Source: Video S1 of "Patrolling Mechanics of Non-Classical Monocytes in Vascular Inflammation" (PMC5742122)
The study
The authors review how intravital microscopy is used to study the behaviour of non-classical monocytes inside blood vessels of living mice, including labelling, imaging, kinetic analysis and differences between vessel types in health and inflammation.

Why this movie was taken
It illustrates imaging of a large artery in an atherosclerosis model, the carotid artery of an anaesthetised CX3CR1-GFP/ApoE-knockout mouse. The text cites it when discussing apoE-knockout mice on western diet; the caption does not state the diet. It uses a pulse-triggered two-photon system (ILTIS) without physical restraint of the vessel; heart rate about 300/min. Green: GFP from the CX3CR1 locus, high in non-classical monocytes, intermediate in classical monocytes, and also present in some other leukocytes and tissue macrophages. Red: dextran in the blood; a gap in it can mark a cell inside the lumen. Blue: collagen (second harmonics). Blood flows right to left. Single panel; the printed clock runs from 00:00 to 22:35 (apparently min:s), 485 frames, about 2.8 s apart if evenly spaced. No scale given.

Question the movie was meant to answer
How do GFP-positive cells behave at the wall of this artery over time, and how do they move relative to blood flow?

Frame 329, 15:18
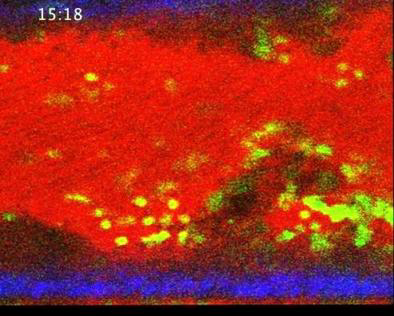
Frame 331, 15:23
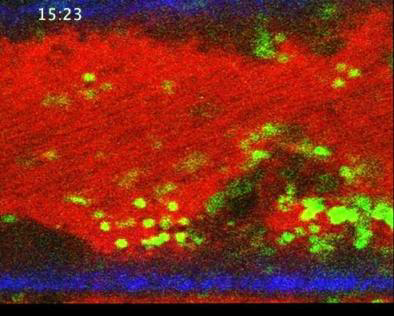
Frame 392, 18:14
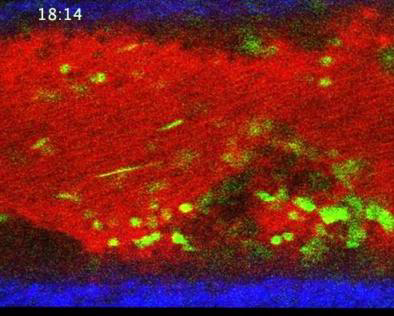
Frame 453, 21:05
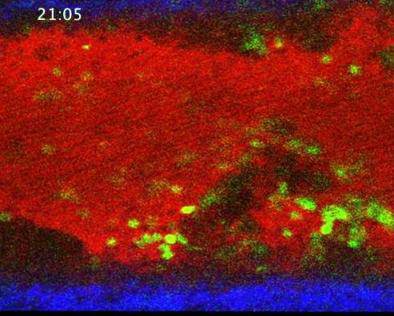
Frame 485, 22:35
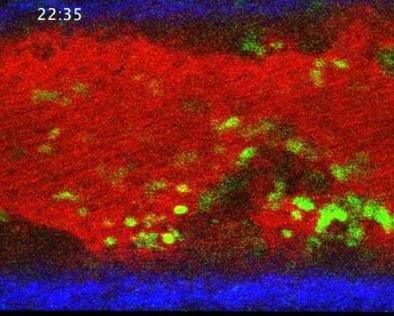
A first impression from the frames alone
The two sides of the plasma-excluding bump hold different GFP-positive populations. Frames: from 15:18 to the end, the upstream side carries large, very bright, nearly confluent bodies with mottled cells. The downstream side carries many small, discrete, compact cells in plasma, and dim mottled cells outline the top of the gap like a cap. Most plane-independent features persist for over seven minutes. Knowledge: in plaques that protrude into flow, upstream and downstream shoulders see different shear and can differ in cell content. Inference: the bump may sort cells, with tissue macrophages or clustered cells upstream and monocytes parked in slower or recirculating flow downstream. An oblique section could give the same layout.

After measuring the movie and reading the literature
Different green-cell patterns flank an artery-wall bump
In one diseased mouse carotid artery, the upstream side of a plasma-poor bump holds a mixture of large green clumps and small green cells while the downstream side holds almost only small separate cells in plasma, but what the cells are and whether flow arranges them is untested.

Three things the claim needs cannot be tested here: what the cells are, how the bump is shaped in depth, and how blood moves around it. There is one artery and one bump.

What is seen is real. A plasma-poor gap protrudes near the lower wall. In seven late time windows, 54 of 118 upstream green objects are wider than 9 px in their narrowest direction, against 9 of 96 downstream; 89 of 118 upstream objects lie where dextran is low, against 4 of 96 downstream. These are repeated counts of roughly 19 and 14 persistent objects. Upstream clumps are larger than random packing of downstream-size cells predicts, in 3 of 3 windows.

Several measurements weaken the idea of two separate populations. The width difference has the same direction in 14 of 14 windows but reaches p<0.05 in 11; matched for brightness, in only 6 of 13. Upstream is a mixture: 23 of its 29 late objects lying in plasma are as small as downstream cells. In the shifted plane at frames 240-260 the area difference nearly vanishes. Upstream dextran is intermediate between lumen and wall, so these cells may be in plaque, on it, or in a slice mixing both.

The timing is optical. The layout flashes up at frames 312-314, recedes, and returns at 325-326, while a size asymmetry exists from the first frames.

Flow sorting, the proposed cause, gains no support. Three of 18 downstream and 7 of 25 upstream tracks moved more than 10 px; displacement and speed did not differ (p=0.53 and 0.12), though the samples are small. The downstream cells also sit in a valley next to a second plasma-poor mound, so they are not simply on a downstream shoulder.

My best account is an oblique slice through a lesion: a crowded GFP-rich region upstream and single, nearly arrested cells in plasma downstream. Macrophage or monocyte identity is inferred; the review itself says this reporter labels several leukocyte and tissue types.

The source review does not compare the two sides in its text or in Figures 1 and 2, nor in the supplement passages searched. Upstream macrophage enrichment is known from cuffed ApoE-knockout mouse carotids and human plaques, and live monocyte arrest on plaque has been filmed. What is left is one live example of a known kind of asymmetry. A labelled z-stack over several lesions would decide.

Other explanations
1. The same kinds of GFP cell on both sides, clustered or stacked upstream and cut obliquely (about 32%). FOR: pattern changes within seconds of a plane step; 23 of 29 upstream cells in plasma are as small as downstream ones; size loses significance in 7 of 13 brightness-matched windows. AGAINST: size direction is the same in 14 of 14 windows and clumps exceed random packing; real clusters of one cell type would still fit.

2. Flow sorting, with monocytes parked in slow or recirculating flow downstream (about 8%). Not tested: local flow was not measured. AGAINST: motion did not differ. After common-drift correction, 3 of 18 downstream and 7 of 25 upstream tracks moved more than 10 px; net displacement 6.3 versus 7.2 px, p=0.53; path speed 2.2 versus 2.9 px/min, p=0.12. Small samples, so a modest difference is not excluded. The tracker does recover longer moves (up to 47 px). A second dextran-poor mound at lower left borders the downstream cells, so they lie in a valley between two mounds. FOR: the anatomy allows slow flow there.

3. Display, saturation or registration artefact (about 5%). Gain steps at 299 and 331 and plane steps at 312-326 are real, but the diameter difference keeps its direction on both sides of them.

Upstream dextran shading: green-free upstream pixels also have low median red, 0.69-0.81, so GFP cells alone do not explain the dark region.

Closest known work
Nearest opened: PMC6179381 (passages). Carotid of ApoE-/- mice with a cuff: plaque upstream is macrophage-rich, downstream has few macrophages. Same: mouse carotid, ApoE-/-, upstream enrichment. Differs: two cuff-made plaques, histology. What is left as new: a live view of one natural bump with arrested single GFP cells downstream, n = 1, identity untested.

PMC5156420 (opened, passages): human carotid plaque, CD68 area 6.3% upstream versus 2.3% downstream. Same idea within a plaque; fixed human tissue.

PMC5882682 (opened, passages): cites macrophage accumulation at upstream shoulders; low shear linked to macrophages in mouse carotid. Histology only.

PMC3443108 (opened, passages): live multiphoton of bead-labelled non-classical monocytes, one arrested on ApoE-/- plaque about 30 min. Same: arrested live monocyte on plaque. Differs: aorta; no comparison of sides by flow in the passages read.

PMC5834547 (opened, passages): patrolling monocytes on early lesions and aorta, live crawling in cremaster venules. No comparison of plaque sides in the passages read.

Quintar 2017 (Circ Res): full text not found in the search; abstract in a check and cited text in a check. It may contain similar images; unchecked.

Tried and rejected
Repeated frames: none. Onset at 15:18 as an event: rejected, plane steps. Different slow motion on the two sides: not found before or after drift correction. Random crowding alone: smaller clumps than observed, 3 of 3 windows; true clustering remains possible. Brightness as the cause of the size difference: direction survives in 13 of 13 windows, significance in 6 of 13, so only partly rejected. Green bleed into red as the cause of the dextran difference: red-green correlation 0.12 and 0.08. Radial dextran profile to prove luminal position: inconclusive. Two wholly separate populations: not supported, upstream is mixed. A first registration script failed and was replaced.

